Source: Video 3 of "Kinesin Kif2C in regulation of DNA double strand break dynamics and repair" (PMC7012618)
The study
The authors ask whether Kif2C, a microtubule-depolymerizing kinesin found in the interphase nucleus, takes part in the response to DNA double strand breaks. They use Xenopus egg extracts and human cell lines, and compare normal cells with cells lacking Kif2C or treated with the inhibitors DHTP (Kif2C) or Taxol (microtubule dynamics).

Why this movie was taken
It is a close-up example from the live imaging of DNA damage foci. Human U2OS cells express EGFP-53BP1 (green), which marks sites of DNA breaks as foci; the breaks are induced with etoposide (20 µM). Spinning disk confocal, 63× oil objective, z-stacks at 0.5 µm steps over 6-8 µm, probably shown as maximum projections. Recordings of this type were taken every 3 min for one hour, usually from 5 min after the last treatment; the exact interval of this clip is not stated, and many frames in the file are repeats. Single panel, 64 by 64 pixels, no clock or scale bar. The genotype and any inhibitor in this clip are not stated.

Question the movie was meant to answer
How do individual 53BP1 foci behave over time in position, shape, number and brightness?

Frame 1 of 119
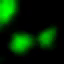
Inside this U2OS nucleus, 53BP1 has already gathered on damaged chromatin, so the break response is under way when the clip begins. Etoposide traps topoisomerase II on the DNA it has cut, and some of these complexes become double strand breaks. From other work, ATM then phosphorylates H2AX around the break, MDC1 recruits the ubiquitin ligase RNF8, which brings in RNF168, and 53BP1 docks on nucleosomes carrying H2AK15 ubiquitin and H4K20 methylation. A focus is therefore a marked chromatin domain with many 53BP1 molecules, which favours end joining by limiting resection, and it may hold more than one break.

Three foci are visible: a large, bright one cut off by the edge of the field, and two smaller neighbours, one brighter than the other. The brighter ones probably hold more 53BP1, though a maximum projection shows only the brightest plane at each point, and the core of the large focus is saturated. Only faint signal lies between the two smaller foci, about a quarter of the dimmer one's peak, so they are separate or barely touching; blur or overlap at different depths could produce that link. The dimmer focus tapers on its outer side, which hints at an irregular domain. The movie can now test whether such domains move, deform, fuse or split, the behaviours in which Kif2C and microtubule dynamics may take part.

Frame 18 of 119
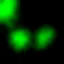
The damaged chromatin domains are changing shape and jostling against one another, but they have neither fused nor split. The brighter small focus briefly bulges toward the large one, then both small foci round up with a clear gap between them. By now the dimmer one has stretched again and lies slightly closer to its partner, with faint signal back in the gap. That link therefore comes and goes, and the dimmer focus's taper was a passing shape. The large focus now extends a faint tail toward the brighter small focus, possibly an early contact, though overlap in depth could look the same.

Such reshaping probably reflects flexing of the chromatin, with 53BP1 exchanging on and off it; in other work, 53BP1 compartments also show liquid-like behaviour. Microtubule forces passed through the nuclear envelope could add to the motion, but this clip cannot separate them. All three foci look brighter now, so a focus or exposure shift is as plausible as new 53BP1 recruitment.

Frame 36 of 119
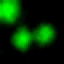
The two small damaged domains draw apart and then come back together, and 53BP1 signal now bridges them more strongly than at any earlier point I have seen, at almost half the dimmer focus's peak. They were well separated partway through, so this is back-and-forth chromatin motion rather than steady approach. Two distinct peaks remain, so I would call it a contact or early fusion at most; overlap in depth could also fill the gap. If the contact is real, 53BP1 and its partners, which bind several sites at once, may help hold the domains together.

The dimmer focus briefly grows an outward tail, then becomes compact. While the pair is farthest apart, its peak slightly exceeds that of its partner, which has dimmed and spread; by the end the partner leads again by a small margin. Such opposite changes cannot come from an exposure change alone; 53BP1 exchange, compaction or a depth shift could explain them. The large focus's faint tail gave way to a broad protrusion that then shortened, so the possible contact there has not developed into fusion.

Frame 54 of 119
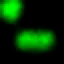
The two small damaged domains now appear to fuse: 53BP1 fills the space between them almost as brightly as it fills their centres, making one elongated body with a shallow notch and two faint peaks. First a narrow bridge persisted between them, then the brighter small focus bulged toward its partner, and the broad joining came abruptly, within one recorded step, probably about 3 min. This strengthens the earlier reading of a real contact, although overlap in depth is still possible.

The domains also move in that same step: the distance between their peaks falls by about 30%, the largest approach so far. The brighter peak dims while the pair's combined signal stays almost unchanged, so 53BP1 has probably redistributed into a shared compartment rather than been newly recruited, while the underlying chromatin stays partly separate. Multivalent binding among chromatin-bound 53BP1 or liquid-like coalescence could do this once chromatin motion brings the domains together. The body has not rounded up, so fusion looks incomplete. In other work, clustering of damaged chromatin helps activate damage-response genes but also raises the risk of joining the wrong ends (PMC10620078).

The large focus compacts and leaves a clear gap, so its possible contact has been lost.

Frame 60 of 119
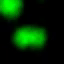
The fusing pair of damaged domains is consolidating into one compartment. The joined body is shorter and its peak brighter, although its total signal does not rise, and the end formed by the initially dimmer focus has pulled inward. Its separate peak is gone, and the strongest 53BP1 signal now runs unbroken from its partner into the middle of the body. The earlier notch has filled, leaving only a slight indentation on the opposite side. This favours compaction over new recruitment, and real fusion over chance overlap, although an elongated body tilting in depth would also look shorter, and depth blur could raise its peak.

Probably the linked chromatin is drawing closer while 53BP1 exchanges and redistributes through the shared domain, with multivalent binding or liquid-like cohesion favouring compaction. The body remains oblong and uneven, so underlying chromatin may be resisting full rounding.

The large focus stays separate. It and the fused body both shift the same way, so part of that movement is probably whole-nucleus motion or drift, but this cannot explain the shortening.

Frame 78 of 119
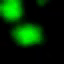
The two fused domains have now become a single compact compartment. Their 53BP1 first smooths into an oval with one central peak; the body then skews toward the end formed by the initially dimmer focus, before shortening into a rounder shape. It brightens as it skews, but the large focus brightens in the same step, so a depth or exposure shift explains that better than recruitment. No separate peaks return at any step, which strengthens the case for real fusion, although tilting in depth could still explain part of the shortening. Probably 53BP1 keeps exchanging through the shared domain while multivalent binding or liquid-like cohesion draws it in, and the chromatin inside yields slowly and unevenly.

The large focus now approaches this body again. It stretches toward it while the fused body stays almost still, which closes about half of the gap; then both shift back the same way and the fused body goes slightly farther. Shared drift cannot close the gap like this, so the first step is mostly local motion or reshaping of the large focus. Only faint signal spans the gap, so this is a near contact and blur could produce the link.

A fourth focus emerges at the field's edge as the large focus advances, but stays in view when both other foci shift back. It may have moved into view independently or risen in depth, or it may be newly recruited 53BP1.

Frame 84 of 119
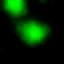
The damaged domains move largely together, so most of this displacement is probably nuclear movement, rotation or residual drift. The large focus and the fused body both shift in one abrupt step after a run of unchanged frames, which are repeats. The fourth focus slips almost out of view in the same general direction, so its visibility here depends on position at the field's edge more than on loss of 53BP1.

The movement is not perfectly shared: the fused body moves farther sideways, and its bright centre separates somewhat from the large focus. The near contact therefore has not become fusion, although faint 53BP1 signal still spans the gap; blur could account for it.

The fused body keeps a single core, now nearer the side away from the large focus, with dimmer shoulders around it. It is no more elongated than before, about 1.3 times longer than wide, but its outline is more angular. Probably the chromatin beneath flexes or turns in depth while 53BP1 stays in one shared compartment. In other work, fusions of 53BP1 foci are slow and mostly do not end in a smooth sphere, which fits self-binding of 53BP1 on chromatin better than a simple liquid drop (PMC10620078).

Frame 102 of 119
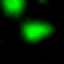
The fused domains keep one shared 53BP1 compartment while their shape changes, and the near contact with the large focus loosens again. After a short unchanged stretch, the fused body tightens around its core, loses much of its dim shoulder on the large focus's side, then spreads into a broad oval. It ends as a wedge, its blunt, bright side nearer the large focus and a taper pointing away. No second peak returns, so this is deformation rather than splitting, although rotation in depth could contribute.

All three foci swing sideways and back together, probably through nuclear movement or drift. In the last step, however, the large focus retracts from the gap while the facing edge of the fused body moves the other way, leaving it darker. That opposition points to local chromatin motion or reshaping. The faint link had lasted through more successive recorded images than the bridge that preceded fusion of the small pair, but it was less than half as bright. Time spent nearby is therefore not enough here; probably fusion needs a closer or stronger contact. The fourth focus persists at the field's edge, without clear growth.

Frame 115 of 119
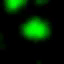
The fused domains draw their taper back in and become a shorter, rounder compartment, still with one 53BP1 core. The side away from the large focus first dims into a shoulder; the core then widens and centres, leaving a soft bulge on one flank and a flatter opposite side. No second peak returns, so fusion has held through another reshaping. Probably 53BP1 keeps exchanging within a cohesive domain while the chromatin beneath flexes, although turning in depth could mimic the shortening.

The large focus withdraws farther, leaving a dark gap, so the near contact has ended without fusion. It is also sliding out of the field, so its smaller visible core and lower signal do not show that it is losing 53BP1. The fourth focus almost disappears, then returns brighter and farther into view while the large focus recedes. Shared drift alone cannot explain that; local motion, a depth change or new recruitment may contribute. Very faint signals at two other field edges could be neighbouring foci.

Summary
Etoposide traps topoisomerase II on cut DNA, and some of these complexes become double strand breaks. From other work, ATM signalling and histone ubiquitination then let 53BP1 dock on the surrounding chromatin, so each focus is a marked domain rather than a single DNA end. No clock is shown, so times are frame numbers. The file holds 20 distinct images, each repeated for about six frames, which fits one image every 3 min for an hour.

At frame 1, three foci are visible, and the two smaller ones are nearly separate. They move apart and together, and 53BP1 bridges them by frame 36. At frame 54 they join abruptly and their peaks draw about 30% closer in one step; by frame 60 they form one oblong body, and by frame 78 a compact one with a single core. The core persists to frame 115 through repeated reshaping. The large focus shows a faint tail toward the pair at frame 18 and lies near the fused body at frames 72 to 96, then withdraws without fusing. Chromatin motion probably brings domains together, and multivalent 53BP1 binding may then hold them.

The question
The movie answers this partly. Position: foci move together, probably through nuclear motion or drift, but also relative to one another (frames 54, 72, 102, 115). Shape: they stretch, taper, bulge and compact throughout. Number: two foci become one (frames 36, 54, 60, 78), with no later splitting visible; other foci appear at the field's edges, probably by moving into view, though recruitment is not excluded. Brightness: the foci often brighten and dim together, which suggests depth or exposure shifts. The small pair's combined signal barely changes as they join, which suggests redistribution. Projection, saturated pixels and cropping of the large focus prevent any measure of 53BP1 recruitment. With genotype and treatment unstated, one fusion in one nucleus says nothing about Kif2C's role.

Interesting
1. Fusion is selective. The small pair joins after three images with a clear bridge, while the large focus keeps a fainter link to the fused body for five images (frames 72 to 96) and leaves. Closeness of contact or chromatin state may matter more than time nearby. Confidence is low, from one case each, and blur could make the faint link. Test: track many pairs in 3D, scoring gap, bridge strength and contact time, with and without oligomerization-deficient 53BP1.

2. The fused focus shares one core but never settles into a sphere: its length is about twice its width on joining (frame 54) and still 1.3 to 1.5 times its width from frame 78 on. In other work, fusions of 53BP1 foci are slow and mostly not spherical, which favoured chromatin-bound 53BP1 self-association over a liquid drop (PMC10620078). Confidence is moderate for the irregular shape, low for the cause, since tilt could contribute. Test: half-bleach fused foci while tracking labelled chromatin in 3D.

3. The small foci trade relative brightness before they fuse. The dimmer one has about half its partner's total signal at frame 1, over 80% at frames 30 to 36, and about 60% at frame 48, so it shows no lasting gain before joining. 53BP1 could pass between them, or each could shift in depth. Confidence is low, because depth may explain it. Test: measure integrated 3D intensity before fusion, and photoactivate 53BP1 in one focus to see whether it reaches the other.

